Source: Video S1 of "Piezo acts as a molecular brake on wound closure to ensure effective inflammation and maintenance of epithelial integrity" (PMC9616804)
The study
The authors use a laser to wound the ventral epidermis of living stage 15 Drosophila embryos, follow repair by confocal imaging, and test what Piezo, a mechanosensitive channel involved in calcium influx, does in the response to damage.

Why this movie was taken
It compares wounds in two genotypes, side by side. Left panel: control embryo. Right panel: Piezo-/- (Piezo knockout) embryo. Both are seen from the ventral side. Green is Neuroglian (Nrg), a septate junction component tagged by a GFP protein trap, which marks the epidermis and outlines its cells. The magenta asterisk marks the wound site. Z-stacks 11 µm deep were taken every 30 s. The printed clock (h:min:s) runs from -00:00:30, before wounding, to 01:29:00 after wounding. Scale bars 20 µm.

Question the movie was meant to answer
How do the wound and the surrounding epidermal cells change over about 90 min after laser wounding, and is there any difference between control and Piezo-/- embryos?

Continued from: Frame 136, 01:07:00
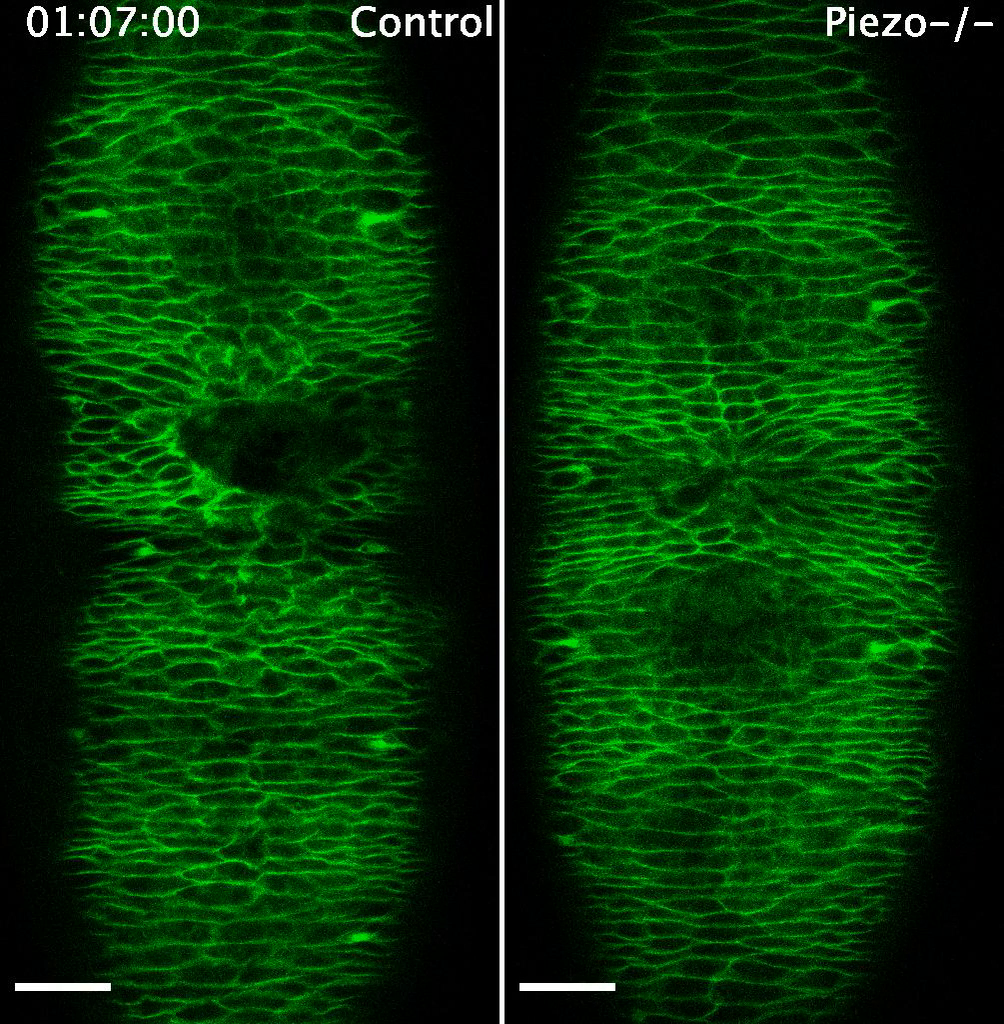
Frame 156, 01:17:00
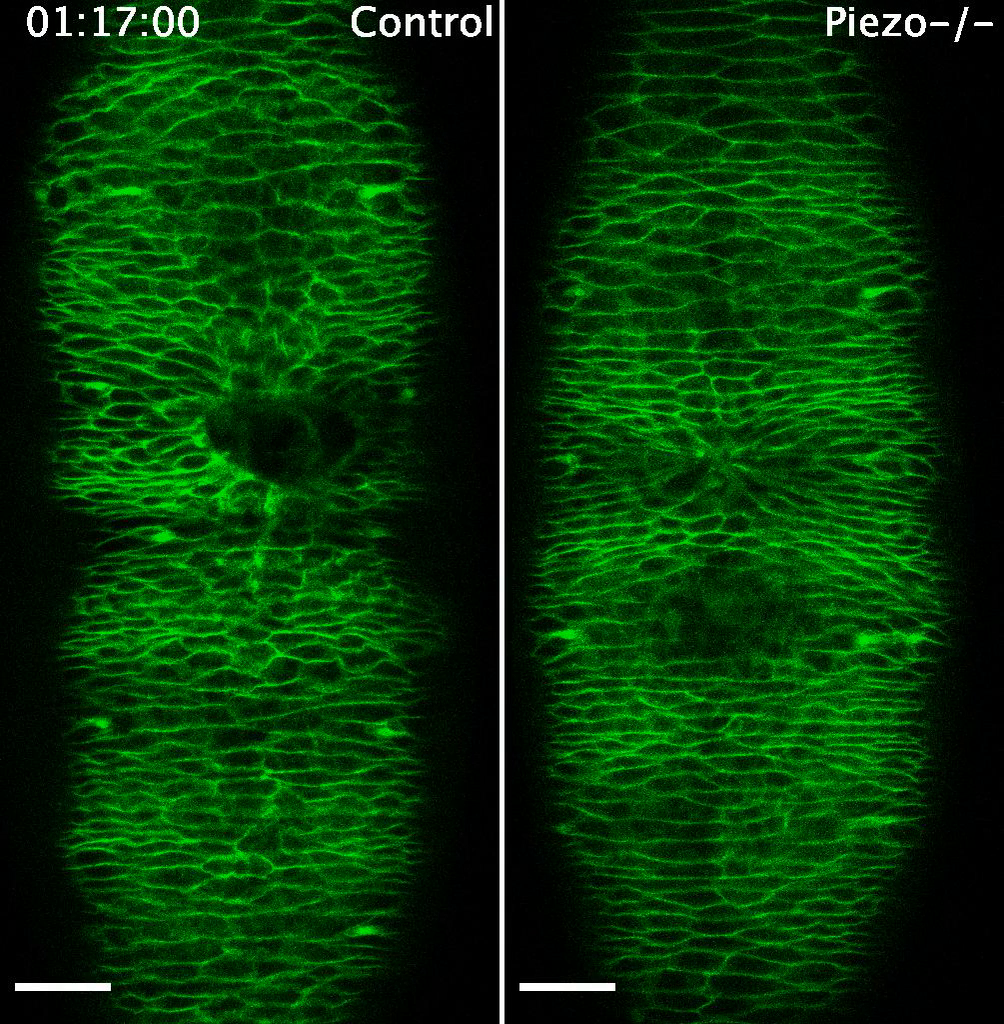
The Piezo-/- epidermis has sealed its wound as far as this view can show, while the control is still shortening its opening from the sides. In the mutant, borders converge on a few bright points where the margins met. The dim wedge beside them neither fills nor shrinks clearly, and it overlaps the edge of a probable blood cell labelled in the companion recording; it is more likely a tapered or sloping cell than a hole, though a tiny gap cannot be excluded. The rosette persists, meaning cell shapes and probably local tension have not relaxed. Whether septate junctions have sealed across the seam is unknown.

In the control, the hole shortens from about 40 to 31 µm, with the brighter flank supplying nearly 6 µm and the fainter one about 2 µm, but its axial width stays near 19 µm. The wound is rounding up without the apposition of anterior and posterior margins seen in the mutant. Rim cells on the brighter flank taper and fan toward it, so the control also pulls on its neighbours, but later. Faint curved outlines emerging inside the hole follow the edges of labelled cells packed around a round, unlabelled core, so they probably mark blood cells clearing debris rather than a new epidermal edge.

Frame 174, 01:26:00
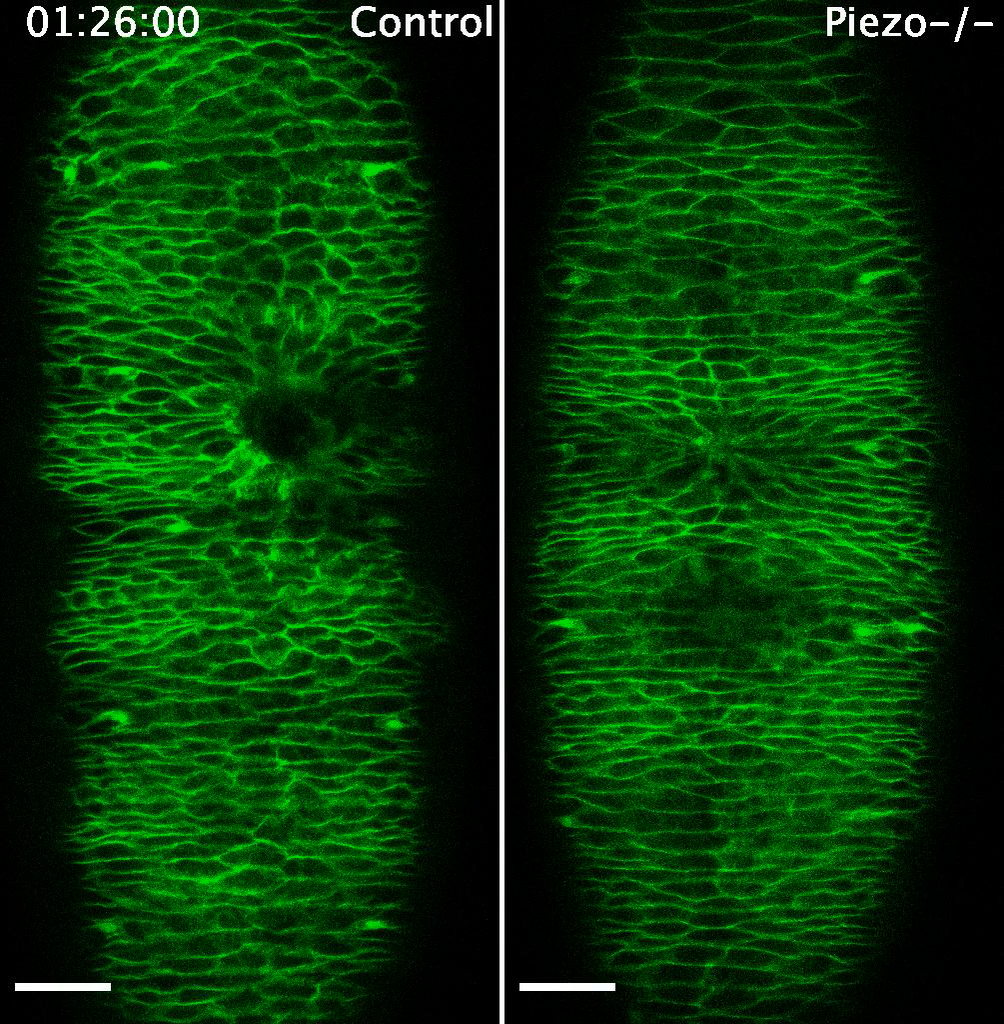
The control epidermis is now closing its wound quickly, long after the Piezo-/- sheet did. Its opening shrinks from about 31 by 19 µm to 20 by 14 µm, halving in area, with most of the loss after about 81 min. The brighter flank advances most, by about 8 µm, while the sharp borders of the fainter flank move only 2–3 µm; the anterior-posterior width at last narrows too. Labelled blood cells fill the space between the curved outline inside the hole and the fainter flank's rim, so the size on that side is uncertain. Attached neighbours taper and fan toward the hole with Nrg borders still joined, building the rosette seen earlier in the mutant, as expected if a contracting rim pulls on them.

The mutant halved its opening at a similar size in about 11 min. The control can therefore close just as fast, which weakens my suggestion that Piezo restrains closing throughout; it may instead prolong the early, slow movement of the flanks, though single embryos cannot show that.

The mutant stays sealed and its rosette barely changes, so cell shapes have not relaxed more than 20 min after the edges met.

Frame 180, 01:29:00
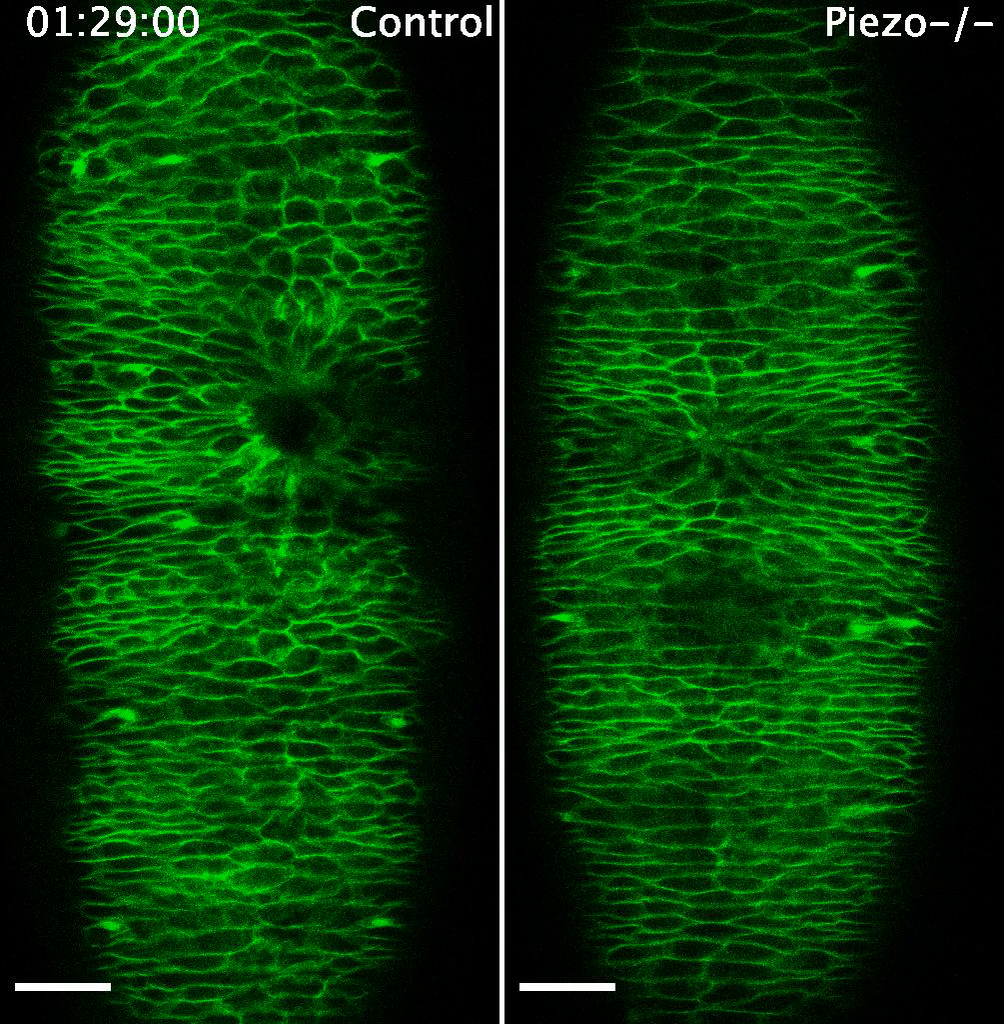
The control epidermis is still closing quickly when the recording ends. Its dark opening shrinks from about 20 by 14 µm to roughly 15 by 13 µm and becomes nearly round, with the brighter flank's rim advancing another 2–3 µm. On the fainter flank the sharp borders stop a few micrometres outside this dark core, with labelled blood cells between them, so the unsealed gap may be somewhat wider. Tapered cells now converge from almost every side with Nrg borders still joined, and midline borders just posterior to the hole point toward it. This fits a shrinking contractile ring pulling on attached neighbours, though actomyosin is not labelled.

The Piezo-/- sheet does not visibly change: its wound stays sealed and its rosette persists, so the edges can hold together before cell shapes relax. Whether the barrier has recovered is unknown.

Both sheets thus bring in their flanks and build a rosette, but the mutant does so much earlier. Piezo is dispensable for closure here, and its loss may shorten the early slow phase, perhaps through altered calcium, tension, adhesion or inflammation. Differences in wound depth, age or tension between two embryos could also contribute.

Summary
The ventral epidermis behaves as a connected, tense sheet. When the laser breaks it, stored tension opens the hole; repair then pulls the edges and their attached neighbours inward. An actomyosin ring probably drives this, but neither actin nor myosin is labelled. Both sheets were continuous before wounding, and opening peaked at about 3–5 min, at similar sizes (33–35 µm along the body axis, about 60 µm around the circumference). Both rims then turned inward along the axis without a clear pause. The Piezo-/- epidermis also brought in its lateral corners by 23.5 min, halved its opening in each of the next two intervals, closed to a slit by 55.5 min, and met along most of its seam by about 63 min. The control narrowed along the axis but held its corners out; one moved from about 28–33 min and the other little until later. It was still about 55 by 23 µm at 44 min, then closed quickly after about 80 min. A dark opening of about 15 by 13 µm remained at 89 min. Nrg-marked borders stayed joined as neighbours tapered into rosettes in both embryos.

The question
The movie clearly answers how these two wounds changed, but only partly whether Piezo causes the difference. The mutant repairs earlier, mainly because its flanks come in sooner and its margins approach faster. A companion movie supports this: a Piezo RNAi wound shrank from about 1,000 µm² at 12 min to 170 µm² at 44 min, while its control went from about 1,250 to 550 µm² and closed by about 86 min. That RNAi wound began smaller, and control timing varies, so these four embryos suggest rather than prove the effect. In mice, loss of epidermal Piezo1 also speeds closure (PMC8577841). Differences in age, tension or damage depth remain possible. The control's dim flank, overlain by blood cells, makes its late sizes less certain. Calcium and barrier function are not shown here.

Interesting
1. The mutant's rosette persists from 67 to 89 min, although its edges have met. In other wounds of this epidermis, myosin pulses shrink junctions and rearrange cells back from the edge (PMC3994776), so cells may be under tension or still exchanging neighbours. Laser cuts of radial borders, longer filming and a dye-leakage test would distinguish these and show whether the barrier is restored.

2. A companion recording of these same embryos labels migratory cells, probably blood cells. At 23.5 min they overlie about 790 µm² of the control opening but 370 µm² of the mutant's. Fewer blood cells could help faster closure, result from it, or be unrelated. Some also lie under the control margins that carry strong, tangled Nrg signal, so that signal may reflect pressing or engulfing blood cells as well as compression; it is not obvious in the second control. Removing blood cells in both genotypes would test whether they slow the rim.

3. Control midline cells anterior to the wound become rounded and polygonal after about 75 min, well beyond the rim, and the same happens in the second control, but much less in this mutant. Tissue well posterior to this control's wound does not change in this way. Wound pull may have relaxed circumferential stretch, but normal development, rolling or focal depth could explain it. Confidence is low; age-matched unwounded embryos and three-dimensional cell tracking would test it.

